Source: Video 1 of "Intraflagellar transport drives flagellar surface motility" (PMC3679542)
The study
The authors use the green alga Chlamydomonas reinhardtii to ask how intraflagellar transport (IFT, motor-driven movement of protein "trains" along the flagellar microtubules) relates to movements at the flagellar surface, using single-molecule imaging, motor mutants, a dynein inhibitor and optical trapping.

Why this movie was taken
To record surface-bound beads and IFT in the same cell at the same time. The cell is of the pf18 strain (paralysed flagella) and expresses IFT27-GFP, which marks IFT trains (green). Beads 200 nm across, dark-red fluorescent (shown red), are coated with an antibody to FMG1-B, the major flagellar membrane glycoprotein. Live TIRF imaging of flagella attached to glass. Three panels, same field: left, beads; middle, IFT; right, merge. Acquired at 5 frames/s (0.2 s per frame); no clock is printed. Each panel is 6.8 × 19.1 µm; scale bar 2 µm.

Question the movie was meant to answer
How do beads bound to FMG1-B behave on the flagellum, and is there any relation between their behaviour and that of IFT trains?

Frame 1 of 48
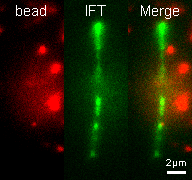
The system is one paralysed Chlamydomonas cell, probably lying with its two flagella spread in opposite directions along the glass. Each is a microtubule axoneme wrapped in a membrane rich in the glycoprotein FMG1-B. From other work, kinesin-2 carries IFT trains along the doublets to the tip, and cytoplasmic dynein-1b (dynein-2) brings them back. This traffic delivers and recycles flagellar components. The membrane can also drag attached objects and glide the cell over a surface. The pf18 mutation stops beating, so any bead transport cannot be a by-product of bending. The antibody-coated beads grip FMG1-B from outside, and the experiment asks whether the IFT machinery inside the membrane moves that glycoprotein.

At this moment IFT27-GFP runs unevenly along a 14 µm line with a dim gap near its middle, where a diffuse haze appears in both channels. The haze is probably the out-of-focus cell body, so each flagellum shows about 6 µm, its base by the gap and its tip at the outer end. The strongest IFT27 accumulation would then be one flagellum's tip, though a single frame cannot prove polarity. One small bead lies on the other flagellum about 3 µm from its tip, almost touching a compact IFT27 spot. That is close enough for a link through FMG1-B, but chance overlap is equally possible until they move together. The larger, brighter beads lie off the axis, probably clumps on the glass, and serve as stationary references if they stay put.

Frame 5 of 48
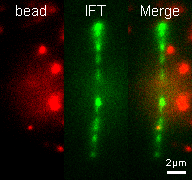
The bead and its neighbouring IFT train separate over this 0.8 s, so their initial closeness was not a stable link. The compact IFT27 spot runs steadily about 1.2 µm toward the outer end of the flagellum, near 1.5 µm/s. That suits kinesin-2 transport toward the tip, though anterograde IFT27 trains in this alga average about 2.1 µm/s elsewhere (PMC5662288), and it modestly supports the assumed polarity.

The bead shifts only about 0.4 µm along the flagellum and a similar distance across it, with steps that shrink from one frame to the next. Sideways travel across the membrane is not expected of cargo held to one doublet track. Bead-bound FMG1-B is probably diffusing in the membrane, though a brief tug is not excluded.

At the proximal end, next to the cell body, one bright IFT27 patch stays put, probably trains gathering near the base, while its tipward portion seems to move off at a similar speed and now lies beside the bead, a second chance for coupling. The off-axis beads remain fixed, so the stage did not drift.

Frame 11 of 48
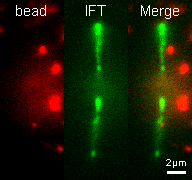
The bead passes from wandering to the first baseward steps, just after a retrograde IFT train goes beneath it. For the first 1 s it stays within about 0.2 µm along the flagellum while IFT27 signal overlaps it, so proximity to a train is evidently not enough to move FMG1-B. One IFT27 spot then comes from the tip side, lies exactly under the bead, and moves on baseward, about 0.85 µm in 0.6 s (near 1.3 µm/s), as expected for a dynein-driven train. As it leaves, the bead jumps about 0.3 µm across the flagellum to its other side and then takes a 0.2 µm baseward step, staying about 0.3 µm behind the train. This could be the start of a tow or another diffusive step; one step cannot tell.

The bead also dims while the reference beads do not. In TIRF, this fits a bead moving around the side of the membrane cylinder, away from the glass.

The compact tipward train continues at about 1.5 µm/s and reaches the distal end, where IFT27 brightens. This strengthens the polarity assignment. The proximal accumulation persists.

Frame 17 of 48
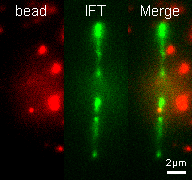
The FMG1-B-bound bead makes its first directed run, probably pulled by dynein. It travels about 1.5 µm baseward in 1.2 s, advancing in every frame at roughly 1.3 µm/s with no reversal, whereas diffusion would scatter its steps both ways. Until it nears the base it also stays on one side of the flagellum, as if following a single doublet. Because the flagellum is paralysed and the reference beads stay fixed, neither beating nor stage drift explains it.

For the first 0.4 s or so, the retrograde IFT train just ahead of the bead moves baseward at the same speed, keeping a gap of about 0.3 µm, so it may be towing the bead. That signal then merges with IFT27 near the base, and the link cannot be resolved. An anterograde train next emerges from the proximal patch at about 1.3 µm/s and meets the bead, which continues baseward for another 0.4 s, so coupling appears selective. Just after they meet, the bead shifts about 0.35 µm sideways across the flagellum and its last step shortens, perhaps because its linkage is loose or was disturbed.

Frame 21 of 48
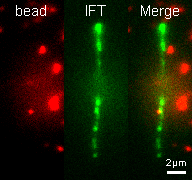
The FMG1-B-bound bead's baseward run has stopped at the tipward edge of the proximal IFT27 patch. Over 0.8 s the bead stays within about 0.2 µm, with a slight tipward creep. Its retrograde motor link has probably been lost or is blocked by the crowded proximal trains; the frames cannot separate these. Such confinement is tighter than its earlier wandering, and the bead also keeps to one side of the flagellum, hinting that it is still tethered rather than diffusing freely.

IFT itself has not stopped. The train that had passed the bead continues tipward by about 1 µm, near 1.2 µm/s, and in the opposite flagellum a dim IFT27 spot moves away from the cell body. The bead's pause is therefore local, not a general motor failure.

Meanwhile a second IFT27 spot separates from the patch on its tipward side and now overlaps the bead. Probably a new train is starting toward the tip, giving the bead a new chance to couple, though it has not clearly moved with it yet.

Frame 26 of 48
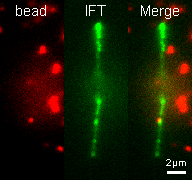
The FMG1-B-bound bead now reverses and is carried toward the tip, probably by kinesin-2 on the IFT train that was starting out from the proximal patch. After about 0.2 s of further pause, the bead advances in every frame, covering about 0.85 µm in 0.8 s (near 1 µm/s). A small IFT27 spot separates from the tipward edge of the patch and stays within about 0.25 µm of the bead as both move. This sustained co-movement is the best evidence so far for coupling through the membrane, and the even steps argue against diffusion. The bead keeps to the same side of the flagellum throughout, as expected of cargo on one doublet track. Most of the patch stays behind.

The same bead has thus moved both ways, suggesting that FMG1-B can engage either kinesin-driven or dynein-driven transport. Another IFT27 spot, probably a retrograde train, approaches from the tip side at roughly 2 µm/s and merges with the signal at the bead. Whether it will recapture the bead is not yet visible.

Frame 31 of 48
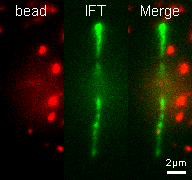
Kinesin-driven transport of the FMG1-B-bound bead persists, and the retrograde train that merged with the signal there did not recapture it: an IFT27 spot reappears behind the bead and continues baseward at nearly 2 µm/s. The bead advances tipward in every frame, covering about 1.15 µm in 1 s and speeding up from about 1.0 to 1.4 µm/s in the last steps. For the first 0.8 s an IFT27 spot travels with it, about 0.1–0.25 µm ahead, which strengthens the case for coupling through the membrane.

That match becomes less certain in the last 0.2 s: the brightest nearby IFT27 spot is now about 0.6 µm behind the bead, with only a dim spot just ahead of it. The brighter spot is probably a following train, while the leading train has dimmed or spread. The bead also dims, perhaps tilting away from the glass. The proximal pool remains.

One supposed reference bead separates from its clump and moves irregularly, about 2 µm from the flagellum, so not every off-axis bead is fixed. The others stay still, ruling out stage drift.

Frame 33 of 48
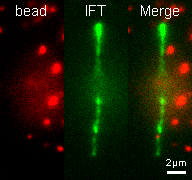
Kinesin-2 probably still carries the FMG1-B-bound bead toward the tip. The bead advances about 0.28 µm in each of two even steps, near 1.4 µm/s, matching the anterograde trains in this flagellum.

Its likeliest carrier is a short, dim train. A spot of IFT27 lies about 0.15–0.3 µm tipward of the bead in each of these frames, bright after 0.2 s and barely above background 0.2 s later, when a brighter spot sits about 0.85 µm behind the bead. That brighter spot is probably the following train, moving tipward at about 1.1 µm/s or more without closing the gap. The brief brightening beside the bead, followed by brightening of the follower, could mean that a retrograde train crossed the bead and merged with the follower. If so, a dynein-driven train again failed to capture the bead.

The loose off-axis bead drifts about 0.6 µm and nears the flagellum, but it has no IFT27 beneath it, so IFT is not moving it.

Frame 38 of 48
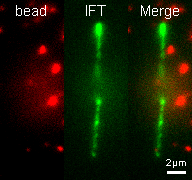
Kinesin-2 probably still drives the FMG1-B-bound bead, now almost to the flagellar tip. It advances 0.27–0.30 µm tipward in every frame, covering about 1.4 µm in 1 s without a pause or reversal and without changing sides, and ends about 0.5 µm from the compact IFT27 spot at the tip. This smooth, constant speed is hard to explain by diffusion.

A dim IFT27 spot moves tipward about 0.3 µm ahead of the bead for the first 0.6 s, favouring the idea that a short, faint train carries it, but it then blends into the distal signal. The brighter spot behind hardly moves for 0.4 s, then spreads and splits: most of it drifts about 0.6 µm baseward, while a dim part seems to leave toward the tip. Probably a following anterograde train and a retrograde train crossed there. The bead steadily dims, probably tilting away from the glass.

The loose off-axis bead disappears within 0.2 s, as expected if it diffused out of the thin TIRF layer without binding the flagellum.

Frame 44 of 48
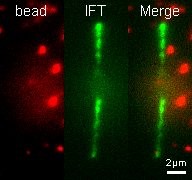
The FMG1-B-bound bead finishes its tipward run and parks beside the flagellar tip. It advances another 0.2 µm or so in the first 0.2 s, slightly slower than the preceding run, then stays put within measurement error for 1 s. It stops abruptly about 0.4 µm short of the distal end of the IFT27 signal, as expected if its anterograde carrier reached the end of its track. From other work, trains are remodelled at the tip before dynein returns them, with the first departure about 3 s after arrival on average (PMC5662288), so the bead may be waiting there. Its tight confinement suggests it is still tethered, not freely diffusing.

IFT continues around it: another dim IFT27 segment advances at roughly 1.7 µm/s, passes the bead and compacts at the tip, without yet starting a return. Behind, the IFT27 spot that had begun drifting baseward runs about 1.4 µm at roughly 1.5–1.7 µm/s and joins the tipward side of the proximal pool, which lengthens. This supports a retrograde train returning to the base, but the merging signals prevent a firm identification.

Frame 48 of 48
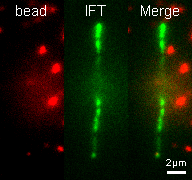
The FMG1-B-bound bead remains parked beside the flagellar tip, shifting only about 0.15 µm in 0.8 s, and that toward the tip spot, so no retrograde return has begun. It has now waited about 1.8 s, less than the 3 s or so that IFT27 trains on average rest at the tip elsewhere (PMC5662288), so the delay is not unusual. IFT27 at the tip is now a compact spot touching the bead, consistent with train remodelling, although a link is unproven.

IFT continues elsewhere. Two IFT27 segments separate from the persistent proximal pool and advance tipward at roughly 1.2–1.5 µm/s, probably driven by kinesin-2, and neither has reached the bead. The pool therefore behaves as a place from which trains set out, as expected near the flagellar base.

In the opposite flagellum, IFT27 still accumulates strongly at the far end, probably its tip, while the stretch beside the cell body stays dim. Overall the bead wandered, ran baseward, then reversed to the tip, partly alongside IFT27, supporting intermittent coupling of FMG1-B to IFT.

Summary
Two paralysed flagella probably extend in opposite directions from one out-of-focus cell body: each shows about 6 µm of IFT27 traffic, and no train is seen to cross the hazy gap between them. IFT27-marked trains run along each axoneme, while the membrane carries FMG1-B, gripped from outside by the bead. From other work, kinesin-2 drives trains to the tip and dynein-1b returns them.

The bead first wandered along and across the flagellum while trains passed it (0–1.8 s), as expected for diffusion in the membrane. Just after a retrograde train passed beneath it, it ran about 1.7 µm baseward at roughly 1.3 µm/s, probably pulled by dynein (to 3.2 s), and paused beside the persistent proximal IFT27 signal (to about 4.2 s). It then reversed and travelled about 4.3 µm tipward, speeding up from 1 to about 1.4 µm/s, probably pulled by kinesin-2 (to about 7.6 s). It stayed parked at the tip until 9.4 s, with no return. IFT continued throughout, so the bead's pauses were local.

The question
Partly answered. The bead clearly switches between wandering, directed runs both ways and pauses (frames 1–10, 10–17, 17–22, 22–39, 39–48). Neither beating nor stage drift can explain this. A link with IFT is supported: a retrograde train led the bead by about 0.3 µm as the baseward run began (frames 10–13), and an IFT27 spot stayed within about 0.3 µm of the bead for most of the tipward run (frames 22–36), though it was dim after frame 30. Yet trains also passed without moving it (frames 1–9, 15, 26), so coupling looks intermittent. Traffic is dense: the same bead path placed at other times meets comparable IFT27 signal about one time in six, so chance alignment is not excluded. One bead, without motor inhibition, shows association rather than cause.

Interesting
1. Crossing trains did not recapture the moving bead (around frames 15 and 26, perhaps 32). Trains may differ in FMG1-B binding, or use other tracks: anterograde and retrograde trains run on different tubules of the doublets (PMC11770126). Moderately sure they crossed, unsure why. Test: kymographs of many beads, with super-resolved or two-colour trains.

2. The bead kept to one side of the flagellum throughout its tipward run but jumped about 0.3 µm across it before the baseward run and again as that run ended. It may ride one doublet during a run and change track between runs. The sideways jumps are clear; the doublet is a guess. Test: three-dimensional bead tracking, to see whether direction changes coincide with moves around the membrane.

3. The opposite flagellum's tip held far more IFT27 than the bead's (frames 1, 48). Its retrograde return or tip turnover may differ, or its tip may simply lie closer to the glass in TIRF. Sure of the signal difference, unsure of a real pool difference. Test: confocal imaging with a membrane marker, and tip photobleaching in both flagella.

